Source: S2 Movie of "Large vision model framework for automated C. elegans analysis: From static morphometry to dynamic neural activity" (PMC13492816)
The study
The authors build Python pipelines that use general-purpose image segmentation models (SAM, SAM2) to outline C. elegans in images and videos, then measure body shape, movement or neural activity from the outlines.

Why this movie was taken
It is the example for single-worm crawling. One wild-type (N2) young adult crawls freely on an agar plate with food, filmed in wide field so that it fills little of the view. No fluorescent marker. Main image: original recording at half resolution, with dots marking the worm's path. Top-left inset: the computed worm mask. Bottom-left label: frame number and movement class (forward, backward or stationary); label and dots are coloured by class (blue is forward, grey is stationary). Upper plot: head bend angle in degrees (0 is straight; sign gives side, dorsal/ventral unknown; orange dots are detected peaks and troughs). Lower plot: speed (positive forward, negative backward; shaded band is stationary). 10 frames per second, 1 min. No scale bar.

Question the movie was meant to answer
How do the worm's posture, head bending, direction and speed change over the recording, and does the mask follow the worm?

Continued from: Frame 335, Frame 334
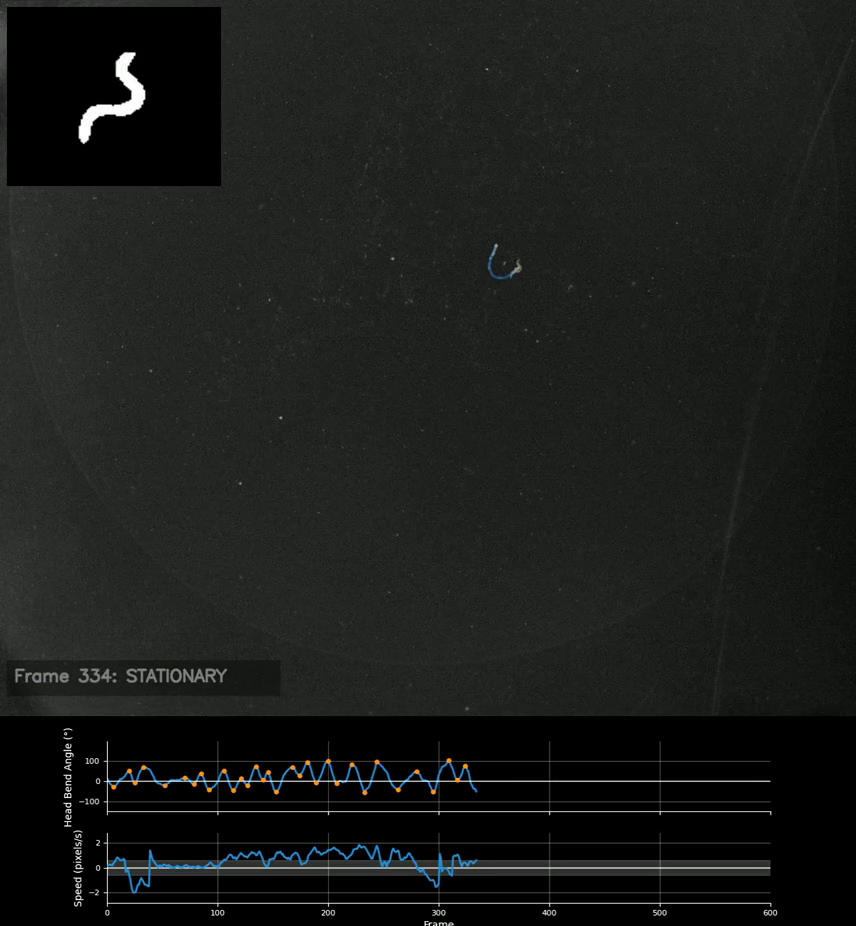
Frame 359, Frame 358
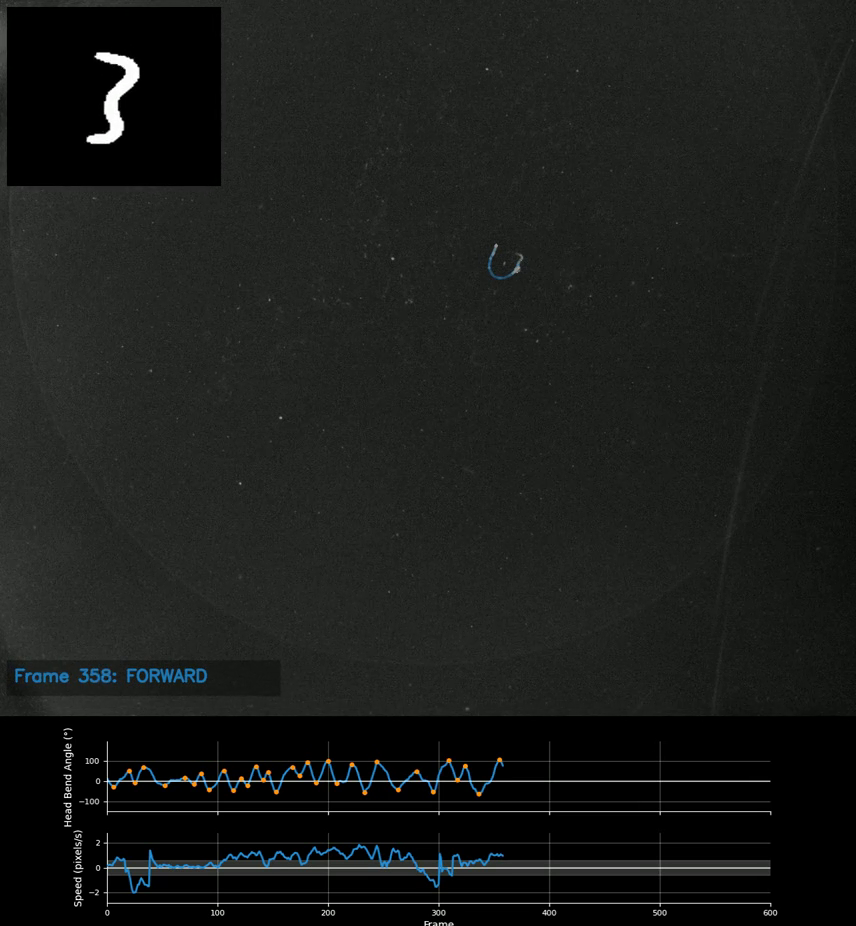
The worm completes its recovery from the reversal and crawls forward on its new heading, now turned about 30° from the one before it backed up. All bends travel tailward: the neck bend of 334 reaches mid-body by 358, the mid-body bend arrives just ahead of the tail, and the old tail bend runs off the tip. Speed rises from about 0.5 to 1.0 pixels/s and leaves the stationary band, so the flickering labels before about 346 reflected slow crawling at a threshold. AVB/B-type drive has probably taken over fully, with proprioception passing each bend backward.

Head angle stays near −60° until about 338, climbs to near zero by 344–346 as that bend passes from the head into the neck, and then swings quickly to about +105° (355). The snout thus straightens only briefly, over a strongly bent neck, before hooking deeply toward the side the path has been curving. The dorsal–ventral bias, perhaps through SMB and SMD, seems to have survived the reversal or returned after it, although one cycle is thin evidence.

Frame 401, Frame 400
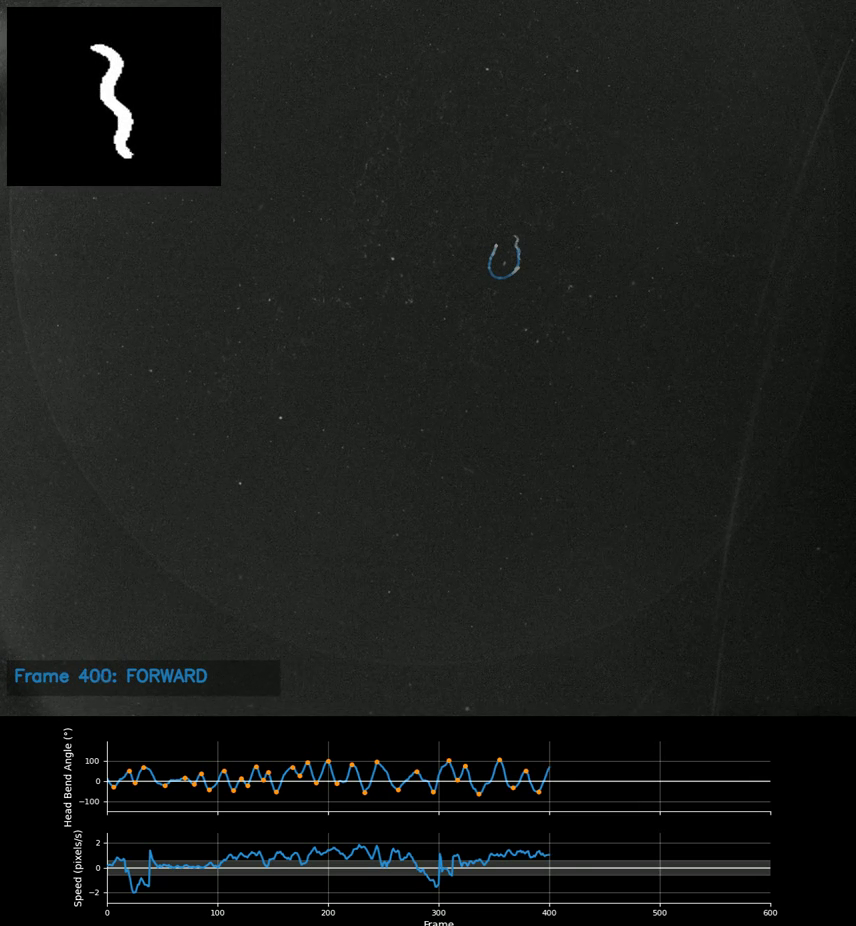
The worm settles into its steadiest forward run since the reversal. The deep neck bend of 358 reaches mid-body by about 373, nears the tail by 387 and has run off by 394, so one bend takes about 3.5 s to travel the body. New bends of alternating side follow it, and by 400 the worm is stretched into a shallower, more regular S. Dorsal and ventral muscles are probably contracting in a well-phased sequence, with B-type motor neurons passing each bend backward under sustained AVB drive.

Speed stays near 1.0–1.4 pixels/s and never re-enters the stationary band, unlike the faltering recovery before about 346.

Head bend runs from +105° to about −30° (368), +50° (379) and −50° (391), then climbs to about +70°, a cycle of roughly 2.3 s. The swings are now more balanced and the path runs nearly straight. The one-sided bias I suggested at 358 therefore did not persist; that deep bend may have been the last part of the re-aiming turn.

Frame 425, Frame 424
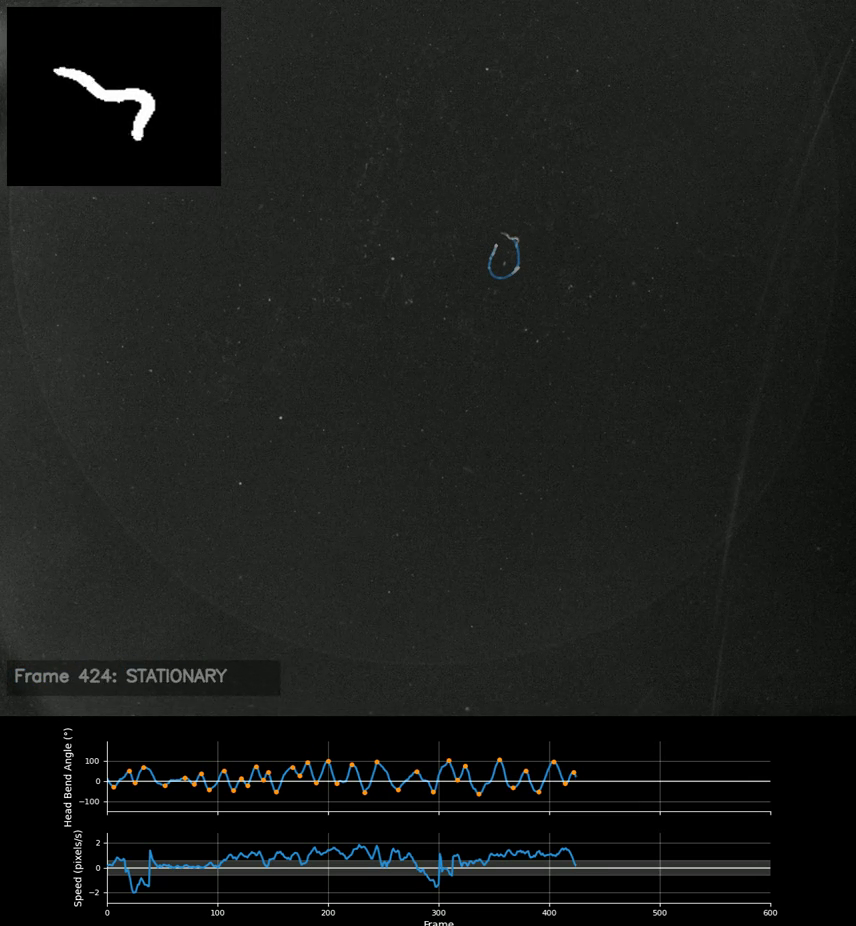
The worm makes a sharp forward turn and then brakes. The head bend already rising at 400 peaks near +95° (404), so the snout swings away from the old heading. The opposite swing reaches only about −10° (414) before the head bends back to about +45° (422). The deep bend travels tailward and by 424 lies behind mid-body, with the front already pointing along the new heading and the rear still on the old one.

The path again curves toward the side favored near 200–228, so the steering bias I said had not persisted at 400 is better described as intermittent, probably a varying dorsal–ventral imbalance in SMB and SMD. No reversal precedes this turn.

Speed climbs to about 1.6 pixels/s near 415, then falls to about 0.3 by 424 while posture still advances slightly. "Stationary" therefore marks abrupt slowing. Forward AVB/B-type drive may be faltering, or the sharp body bend may be reducing thrust; whether a pause or reversal follows is not yet visible.

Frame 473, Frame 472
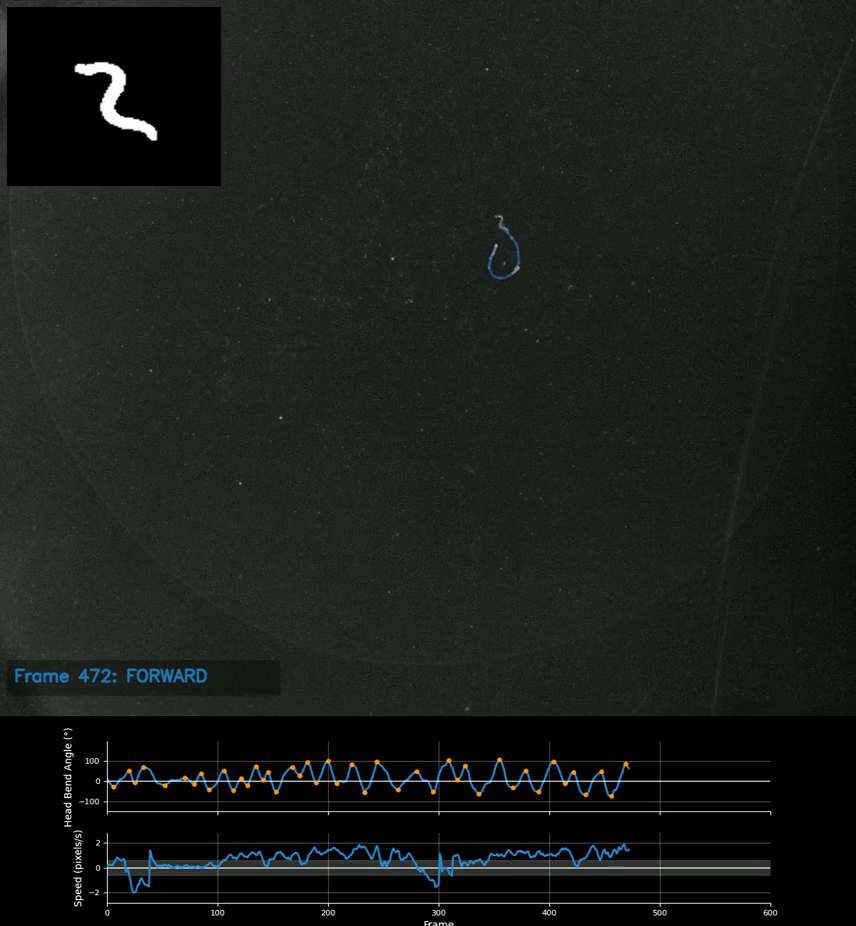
The worm recovers from its brake without reversing and settles into a fast forward run. Its bends hold almost still until about 428. The sharp body bend then nears the tail by 433 and has run off by about 441, while speed climbs out of the stationary band to about 1.8 pixels/s near 440, dips below 1, then returns to roughly 1.8. The 424 dip was thus a brief loss of thrust, probably with forward AVB/B-type drive maintained or quickly restored.

The head now swings strongly both ways: about −65° (433), +50° (447), −70° (456) and +85° (469), a cycle near 2.3 s. During the stall the head makes a new bend to the same side as a shallow one waiting just ahead of mid-body. The two join near 436–440 into one long curve that then travels to the tail, so the head rhythm restarted before the body wave had cleared. The stronger opposite swings carry the front away from the favored side, so the path straightens instead of closing its loop. Any SMB/SMD imbalance has probably faded or briefly reversed.

Once the wave is regular, bends pass along the body at about 0.26 body lengths per second, only slightly faster than in the 358–394 run. The higher crawling speed thus needs no large change in the wave.

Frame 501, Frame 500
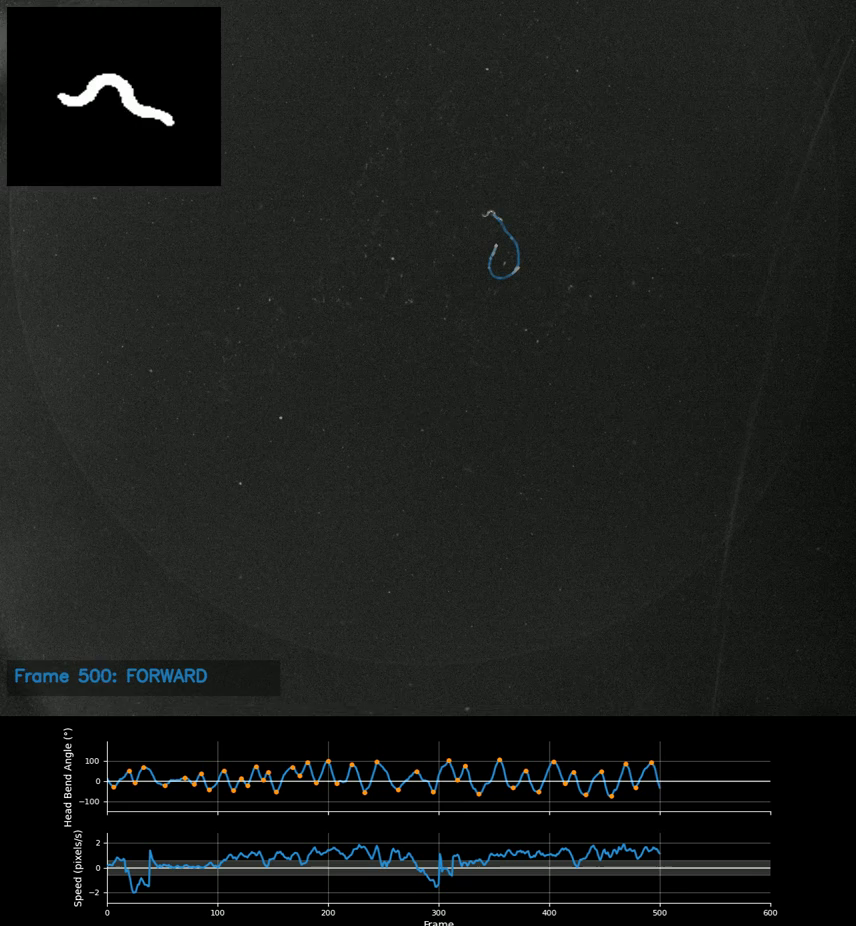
The worm keeps running forward and steers toward its favored side again. Head bend falls quickly from the +85° peak at 469 to only about −30° (near 478), then climbs more slowly to about +95° (493) before swinging back to about −35° at 500. The head and neck swing toward the favored side, the body behind follows, and by 500 the heading has turned about 30°. The SMB/SMD imbalance I thought had faded has thus probably returned, which supports a bias that comes and goes every few seconds.

The neck bend of 472 reaches mid-body by about 481, the rear by 487 and the tail by about 496. Neck to tail takes about 2.4 s, against about 3.0 s over the same stretch in the 358–394 run. Faster wave passage therefore explains part of the higher speed, probably under sustained AVB/B-type drive.

Speed briefly dips below 1 pixel/s near 480, recovers to about 1.6 and is near 1.3 at 500. The wave never stalls, so the dip probably reflects reorientation or a momentary loss of thrust.

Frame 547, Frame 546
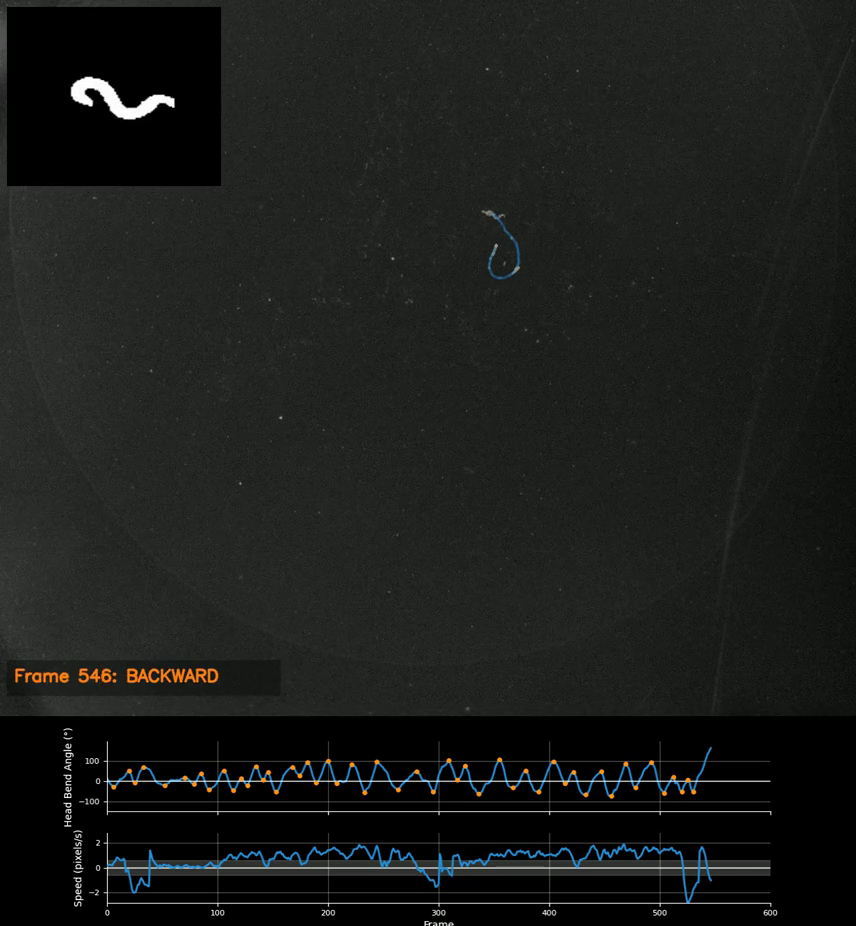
The worm abruptly ends its forward run, backs up quickly for about 2 s, then stops and folds its head into the deepest bend so far. Bends travel tailward until about 519, then run headward: the tail-side bends of 532 move forward by 539, and a fresh bend forms near the tail.

Speed drops from about +1.3 to −2.8 pixels/s within a second of frame 519, and the body backs about a third of its length, faster and more sharply than in the 278–298 reversal. Activity has probably switched from AVB/B-type to AVA/A-type drive; no trigger is visible. The body is still backing during the "forward" spell near 536–542, then rests and creeps forward during the "backward" label at 544–546, so both labels are probably sign errors, as near 301.

Head bend makes short swings (about −60°, +20°, −50°), then climbs from −50° at 531 to about +165° at 546. The headward wave brings the neck toward this side, but the deepest curl forms at the snout around 542–546, as backing ends, and begins to move tailward. That points to active head bending, perhaps by SMD and RIV, at the switch to forward drive. In other work, SMD activity peaks at this switch and scales with the turn (PMC7014571). Such bends begin omega turns elsewhere; the head has not yet met the body.

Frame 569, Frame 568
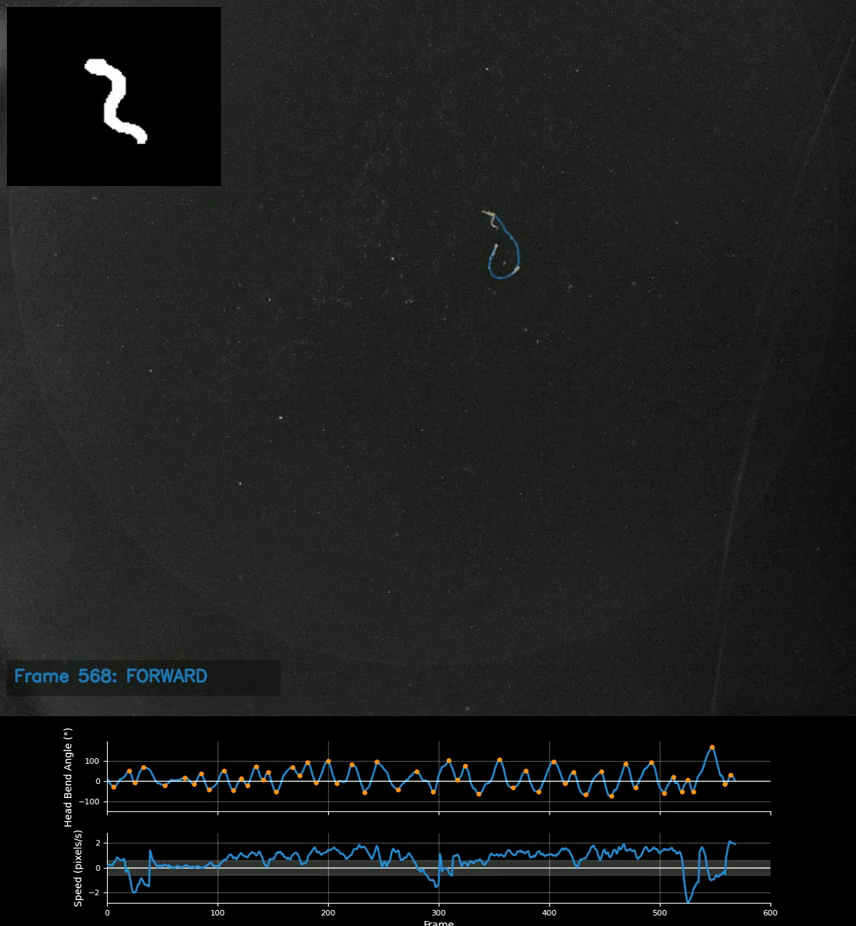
The worm completes an omega turn, folding its head back onto its body and leaving on a heading about 140° from its old one. The snout meets mid-body by 550, slides past it by 558 and leads out of the loop from 562. The rear body is drawn around behind it, and by 568 the front has opened into a forward-travelling S while the tail tip is still tightly curled. The deep bend therefore ran tailward, confirming the turn I left open at 546.

AVA/A-type drive has probably given way to AVB/B-type drive while one side of the neck stayed strongly contracted, perhaps through SMD and RIV. In other studies omega turns after touch are usually ventral (PMC3614513); this bend has the sign of the earlier steering bias, so the favored side may be ventral.

Head angle peaks near +165° (547) and falls to about −15° (559). While head and body touch, the mask keeps the loop open but fuses the two, branches near 556–560 and becomes a blob around the tail from about 565. Angle and the "backward"/"stationary" labels are therefore unreliable. Speed then reaches about 2 pixels/s, partly perhaps from unfolding.

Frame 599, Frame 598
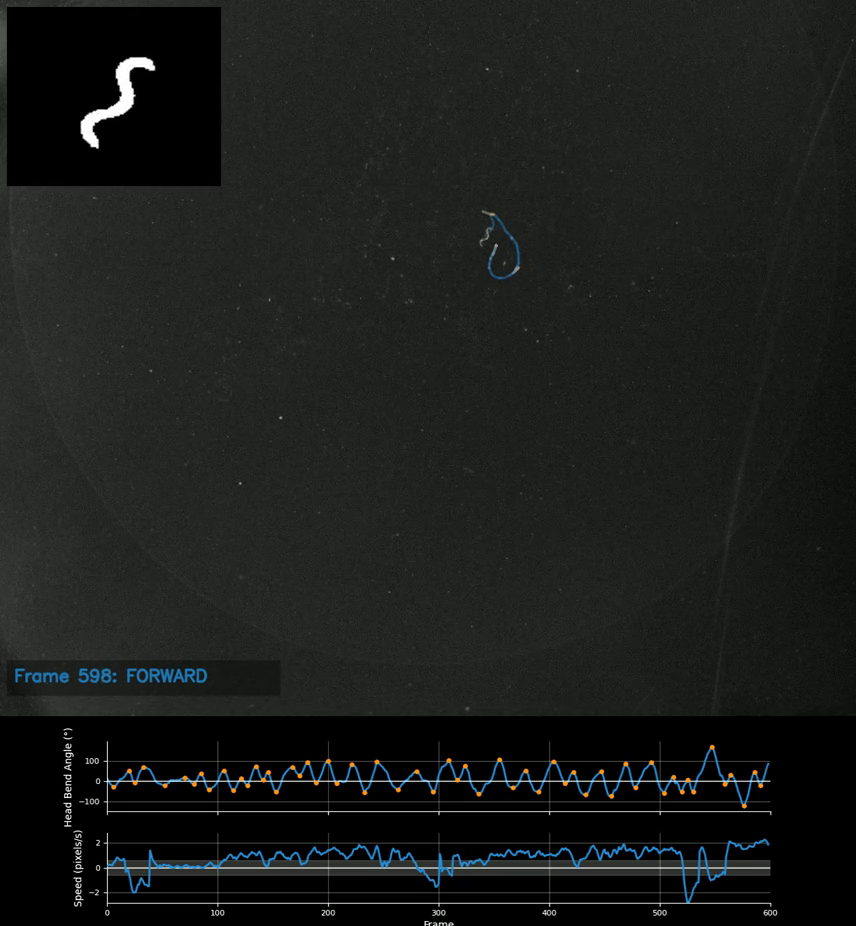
The worm accelerates away from its omega turn, then re-aims with a deep bend to the opposite side. Head angle plunges from about +30° to −120° near frame 576, the largest negative swing of the recording. The bend forms a hook in the anterior body by 579, passes mid-body by about 582 and reaches the tail around 589–594. The front leads off on another heading, which undoes about half of the omega turn and leaves the worm only about 65° from its path before the reversal.

SMD and SMB activity may have rebounded onto the muscle opposing the omega bend. The worm can therefore bend deeply to either side, which weakens my guess that the earlier favored side is ventral.

Smaller head swings follow (about +45°, −20°), then one toward the favored side (about +90°). The −120° bend crosses the body in roughly 2 s, faster than earlier waves, and the body's bending cycle shortens too, to about 1.9 s from about 2.4 s. Head rhythm and wave have thus sped up together. Crawling holds near 0.19 body lengths per second, about a third faster than in the 433–516 run, after the body has opened. The acceleration I partly credited to unfolding is thus mostly genuine, probably reflecting strong AVB/B-type drive. Once the tail uncurls near 572, the mask again follows the posture and "forward" fits the wave.

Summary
The worm crawls by contracting dorsal and ventral body-wall muscles alternately and out of phase along its length. The wave runs tailward in forward crawling and headward in reversal. Elsewhere, AVB/B-type and AVA/A-type neurons drive these two states; no neurons were imaged here.

The worm first backed up briefly (about 2–4 s, 0.3 body lengths), then held its body nearly still (4–10 s); its head was almost still at first and swung only in the second half. It crawled forward from about 10 to 28 s, curving as head bends favored one side. It slowed, reversed (about 28–30.5 s, 0.2 body lengths) and re-aimed with a deep head bend, recovering slowly until 34 s. A longer forward run followed (about 34–52 s), with brief brakings and intermittent steering to the same side. It then reversed sharply (52–54 s, 0.35 body lengths), folded into an omega turn (about 54–57 s) that swung it round by about 140°, and left at its fastest forward speed. A deep opposite bend near 58 s undid about half of that turn, leaving it about 65° from its earlier path.

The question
Partly to clearly. Posture, head bending and the main switches are well shown: the pause (frames 43–104), forward runs (104–278, 346–519), reversals (20–42, 283–305, 521–542) and omega turn (546–568). Head bend was mostly within about ±100°, reaching +165° in the omega turn and −120° after it.

Forward speed was mostly 1–2 plotted units, with backing peaks of −1.5 to −2.8. The axis says pixels/s, but the distance covered fits pixels per frame: one unit is about 0.11 body lengths per second, so forward crawling was about 0.1–0.2 and the fastest backing about 0.3.

The mask follows the open body well but fuses and branches during self-contact (about 550–571). Labels are weaker: "stationary" often covers slow crawling (166, 278, 334). Speed jumps to forward near 40, 301 and 536–542 while the wave and body still move backward, so they are probably sign errors. The head angle follows the same end whenever the outline is open, so no head–tail swap is needed. Head identity rests on movement.

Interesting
1. The pause has two phases: body and head nearly still (about 43–74), then head casts over a still body (about 75–104), about 3 s before crawling resumes. Head circuits may restart before body motor drive. The timing is fairly sure, the mechanism a guess; in other work SMD and B-type neurons can oscillate independently (PMC7014571). Calcium imaging of SMD together with AVB and B-type neurons during spontaneous pauses would test it.

2. Steering bias toward one side comes and goes over seconds (168–228, 404–422, 478–493), and the omega bend has the same sign. A fluctuating dorsal–ventral imbalance, perhaps in SMB/SMD, could cause it; so could an unseen food or odor gradient. I am moderately sure of the bias, unsure of its cause. Marking the vulva, filming many worms on uniform food, and silencing SMB or SMD would help.

3. Wave passage and bending rhythm change together. Bends travel at about 0.16 body lengths per second with a 3.3 s cycle in slow crawling (110–186), about 0.25 with a 2.3–2.4 s cycle in the main runs, and about 0.4 with a 1.9 s cycle after the omega turn. The wavelength stays near 0.55–0.6 body lengths, perhaps longer at the end. A common forward drive, or proprioceptive coupling of body to head, could set both. I am moderately sure of the trend, from one worm. Curvature maps from many worms, with AVB or B-type activity manipulated, would show whether the two can be separated.

